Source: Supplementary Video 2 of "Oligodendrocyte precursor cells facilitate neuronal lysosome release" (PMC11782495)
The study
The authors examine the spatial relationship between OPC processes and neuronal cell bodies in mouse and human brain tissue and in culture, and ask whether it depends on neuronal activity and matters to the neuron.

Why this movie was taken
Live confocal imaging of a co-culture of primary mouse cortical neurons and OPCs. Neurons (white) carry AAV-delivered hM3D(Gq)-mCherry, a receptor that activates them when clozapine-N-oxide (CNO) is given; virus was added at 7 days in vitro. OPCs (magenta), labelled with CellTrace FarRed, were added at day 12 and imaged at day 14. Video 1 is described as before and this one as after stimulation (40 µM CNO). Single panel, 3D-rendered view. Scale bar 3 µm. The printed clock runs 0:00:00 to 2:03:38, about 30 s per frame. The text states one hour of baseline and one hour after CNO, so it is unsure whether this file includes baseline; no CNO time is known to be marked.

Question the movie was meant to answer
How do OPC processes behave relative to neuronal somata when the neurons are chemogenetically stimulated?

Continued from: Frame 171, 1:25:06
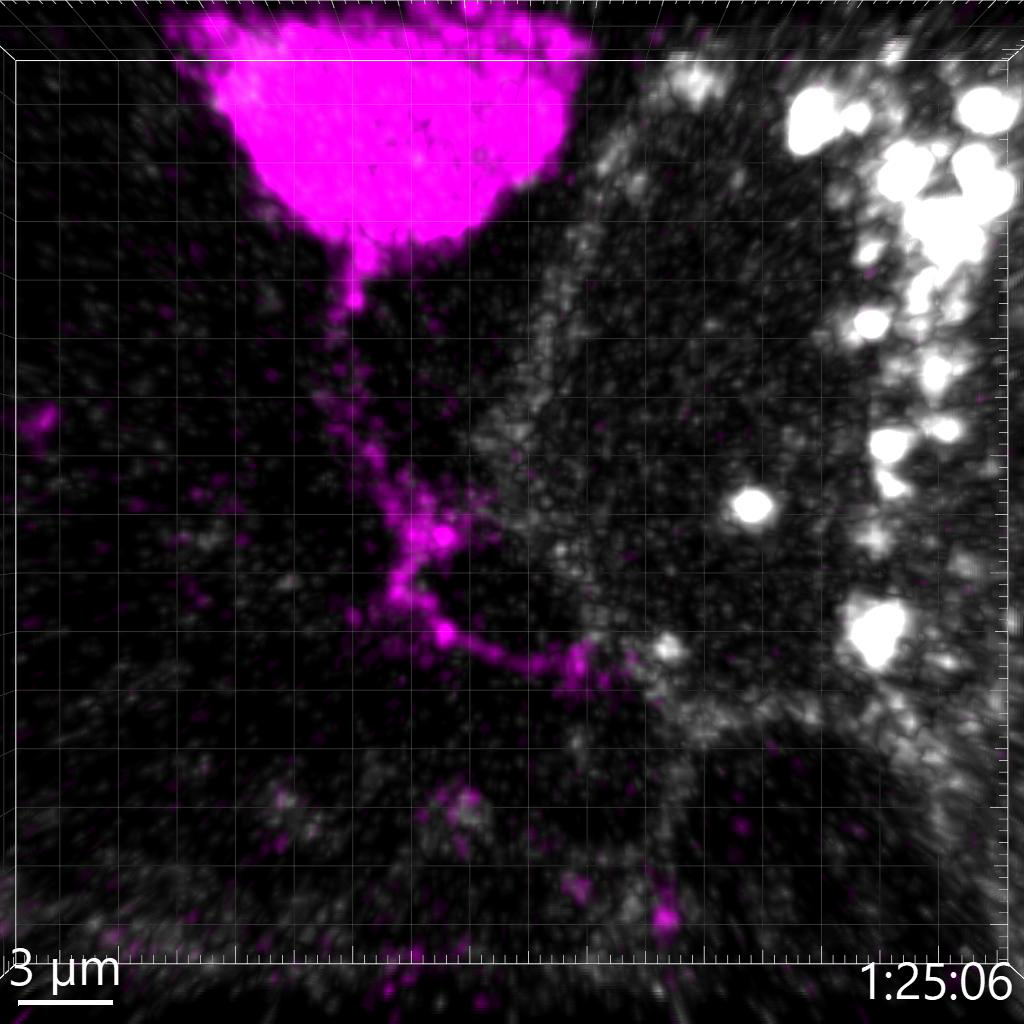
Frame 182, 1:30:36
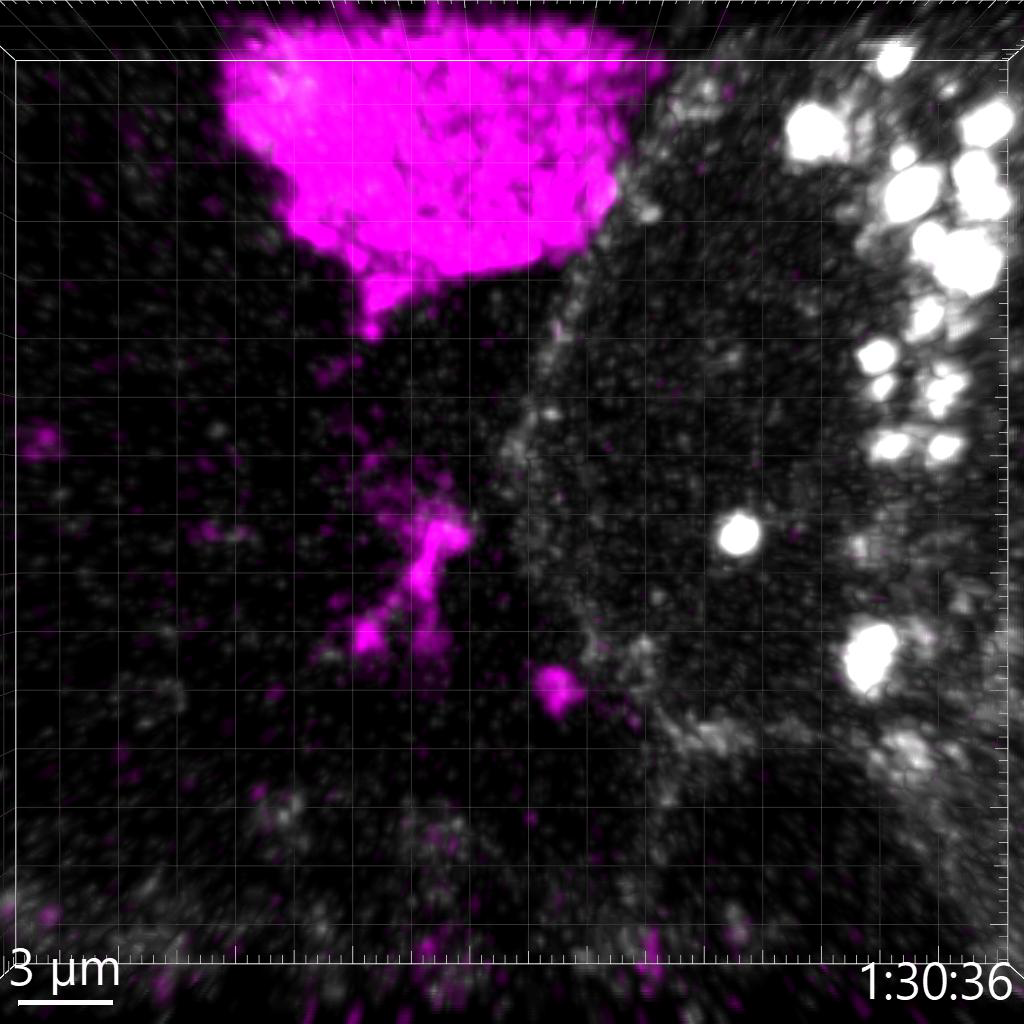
The OPC is now closing on the neuron with its bulk while its thin processes come apart. The thick base moves 1 to 2 µm toward the soma, comes close to it by about 1:28, and by 1:30:36 lies against the membrane outline with no resolvable gap. Its far flank shifts the same way, so this looks like movement of the whole mass as well as spreading. At about 12 µm across, what I called the base is probably the OPC cell body, perhaps pulled by actomyosin.

CellTrace first brightens the neck, at 1:27:06, then the neck breaks within about 90 seconds and leaves a short stub, consistent with cytoplasm draining back. The thread to the soma fragments over the same minutes. Its far end rounds into a bead near the soma edge, while the shaft's foot forks. The spur briefly nears the soma at 1:26:06. Depth drift could hide links, but not easily explain the sideways approach.

This is the broadest apposition so far. No such body contact occurred in the 52 minutes of baseline, where the visible base stayed small, but it comes so late here that time in culture, light exposure or chance migration could explain it as well as CNO.

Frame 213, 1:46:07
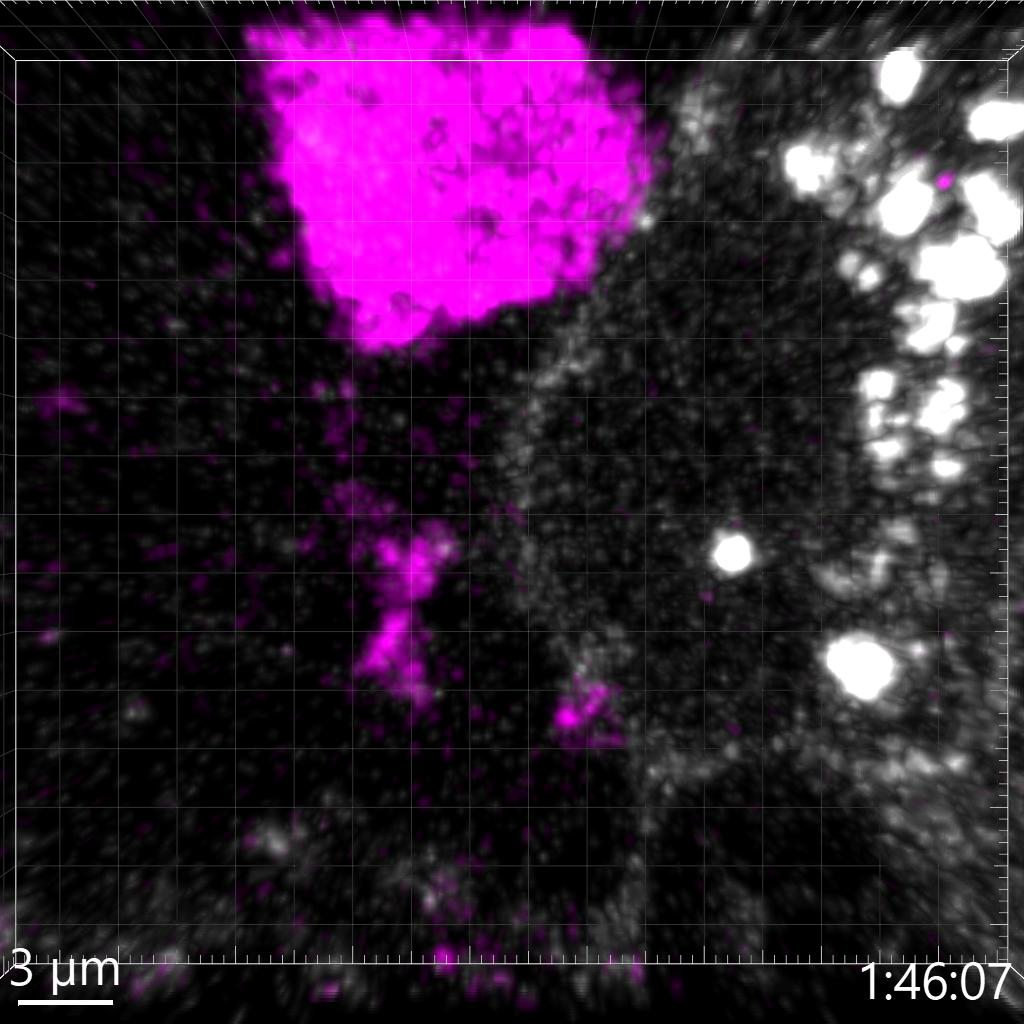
The OPC is keeping its probable cell body against the neuron and extends that apposition a little, making this its longest broad contact so far. By about 1:38 the apposed edge reaches roughly 2 µm farther along the soma toward the neurite, then holds. Membrane contact is still unproven. The far flank draws in by 1 to 2 µm, so the mass shifts and reshapes beside the soma, probably through cortical actomyosin.

The neck stub persists until 1:43:37, then by 1:46:07 gives way to a broad, blunt bulge pointing along the old process. Cytoplasm probably refilled the stub, but no continuous link to the shaft returns. The shaft keeps its forked foot through about 1:44, then breaks into dim lumps. Its spur gains no lasting foothold. The piece at the soma edge stays near the emerging neurite while changing shape, which again favours local anchorage.

The neuron shows no comparable change, and the blurred outline at 1:46:07 leaves a depth shift possible. The flash of CellTrace signal over the whole field at 1:41:07 lasts one frame and is an imaging fault, not a cellular event.

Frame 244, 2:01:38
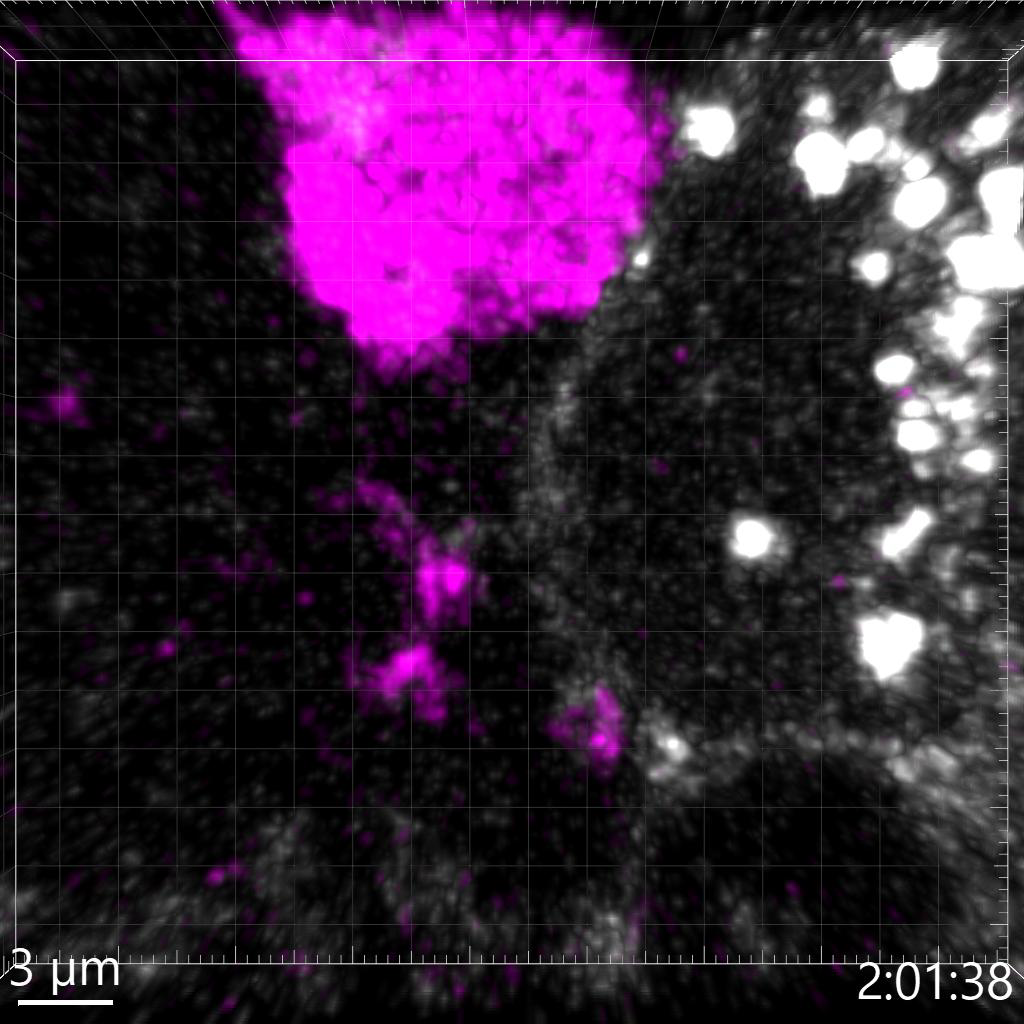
The OPC keeps its probable cell body against the soma to nearly the end of the movie, so this broad apposition has lasted about half an hour. Its flank stays at the neuron's outline with no resolvable gap, even as the neuron shifts by just under a micrometre. That could reflect adhesion, but also common drift or crowding. The far upper side tapers outward from about 1:54, so the body is still remodelling without clearly covering more soma.

The thin processes gain little. The shaft gathers into one strand by 1:48, then separates into two lumps by 1:56, while a faint, intermittent trail below the body suggests its old neck survives. The piece by the emerging neurite stays at the soma edge, favouring anchorage.

Inside the neuron, a diffuse mCherry patch near the apposed flank becomes a bright, stable punctum by about 1:49, and another patch by the neurite flickers brighter from about 1:52. Endosomal clustering of receptor or a depth shift could explain both; neither demonstrates a response to OPC contact or CNO.

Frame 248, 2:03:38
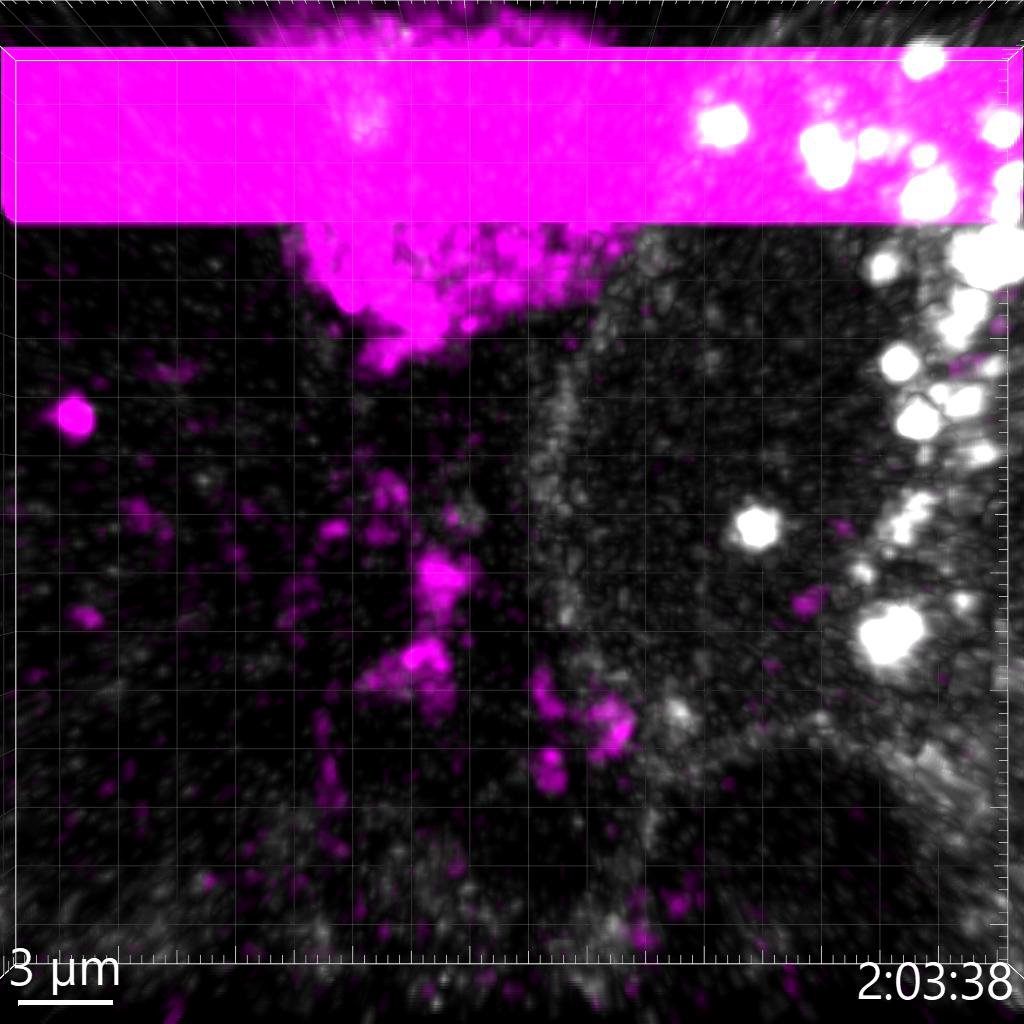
The OPC holds its probable cell body against the neuron through 2:03:08, still with no resolvable gap, so the broad apposition lasts to the last clean view. The neck stub sharpens at 2:02:08 and a beaded trail of CellTrace runs from it toward the shaft, supporting a surviving thin neck. The trail fades again within a minute, so it probably lies near the detection limit. The two shaft lumps and the piece by the emerging neurite stay in place.

At 2:03:38 a straight-edged, saturated band crosses both cells. This is an acquisition or rendering fault, not OPC spreading, and the new CellTrace spots in that same frame, including those beside the soma-edge piece, cannot be trusted as growth.

Overall, thin processes repeatedly probed and withdrew, as they also did in the baseline recording, while the cell body made the lasting approach. The large approach is absent from that baseline, although the process had already been closing slowly on the soma there. With one pair, no activity readout and no unstimulated two-hour control, this movie cannot attribute the approach to neuronal activation.

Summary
OPCs carry receptors for neuronal signals (PMC11385347). Gq signalling through hM3D should raise calcium and firing (PMC6860986), but mCherry marks the receptor, not activity. Video 1 shows this same pair unstimulated, so CNO was probably already given at 0:00. In that baseline a fine thread ran from the OPC process past the soma edge and along the emerging neurite, breaking and re-forming within minutes. Here its middle was missing at 0:00. A thin thread reached the soma edge near 10:30 and was lost by about 20 minutes. A CellTrace-filled body 4 to 5 µm wide crossed the field from 36:32 to 41:33; it was probably debris or a loose fragment. Short spurs and a piece near the neurite persisted or returned, and the process rejoined this piece from about 1:20 to 1:25. Meanwhile the OPC's thick mass, probably its cell body, expanded in view from about 22 to 113 µm², with clear advances at 0:47–0:54 and 1:25–1:31. By 1:30:36 it had no resolvable gap to the soma, and this held until 2:03:08. The original shaft dwindled to lumps. The soma edge facing the OPC changed from rounded to straight and oblique, mostly before the two met. The flash at 1:41:07 and the band at 2:03:38 are faults.

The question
The movie answers this partly. Near this soma, thin OPC processes repeatedly extended, withdrew and left small pieces at the edge, without a lasting gain in process coverage (0:00, 10:30, 1:09:35, 1:22:36). The same pair did much the same at baseline, when the fine link was at least as continuous. The durable change was close apposition of the probable cell body, from 1:30:36 onward, which baseline never showed. The process had, however, already closed about 2 µm on the soma during baseline. Whether stimulation caused the approach is not answered. CNO addition is unmarked, neuronal activity is not reported, only one pair is shown, and time and light exposure differ along with CNO. Vehicle-treated or receptor-negative cultures filmed for two further hours are needed. Apposition at this resolution does not prove membrane contact.

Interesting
1. The OPC mass grew in view as its main process thinned and beaded. Material may be retrieved into the body before the cell relocates, or the body may move into the imaged depth; phototoxicity or bleaching could also thin the process. Confidence is high for the change in view, low for the cause. Test with a membrane reporter, a nuclear marker, deeper volumes and lower light dose.

2. A small CellTrace piece stayed near the soma–neurite junction while its link to the shaft came and went, as at baseline. This could be a local adhesion site joined by a very thin thread that refills. Confidence is moderate for persistence, low for adhesion. Test with correlative electron microscopy and adhesion or synaptic markers.

3. The soma edge facing the OPC drew back by about 3 to 4 µm beyond the neuron's drift, largely by 0:47, while the OPC mass was still about 4 µm away. The soma may have changed shape under Gq activation, or rotated or shifted in depth. Confidence is moderate for the change, low for the cause. Test with full volumes, a neuronal cytoplasmic marker, calcium imaging and vehicle controls.

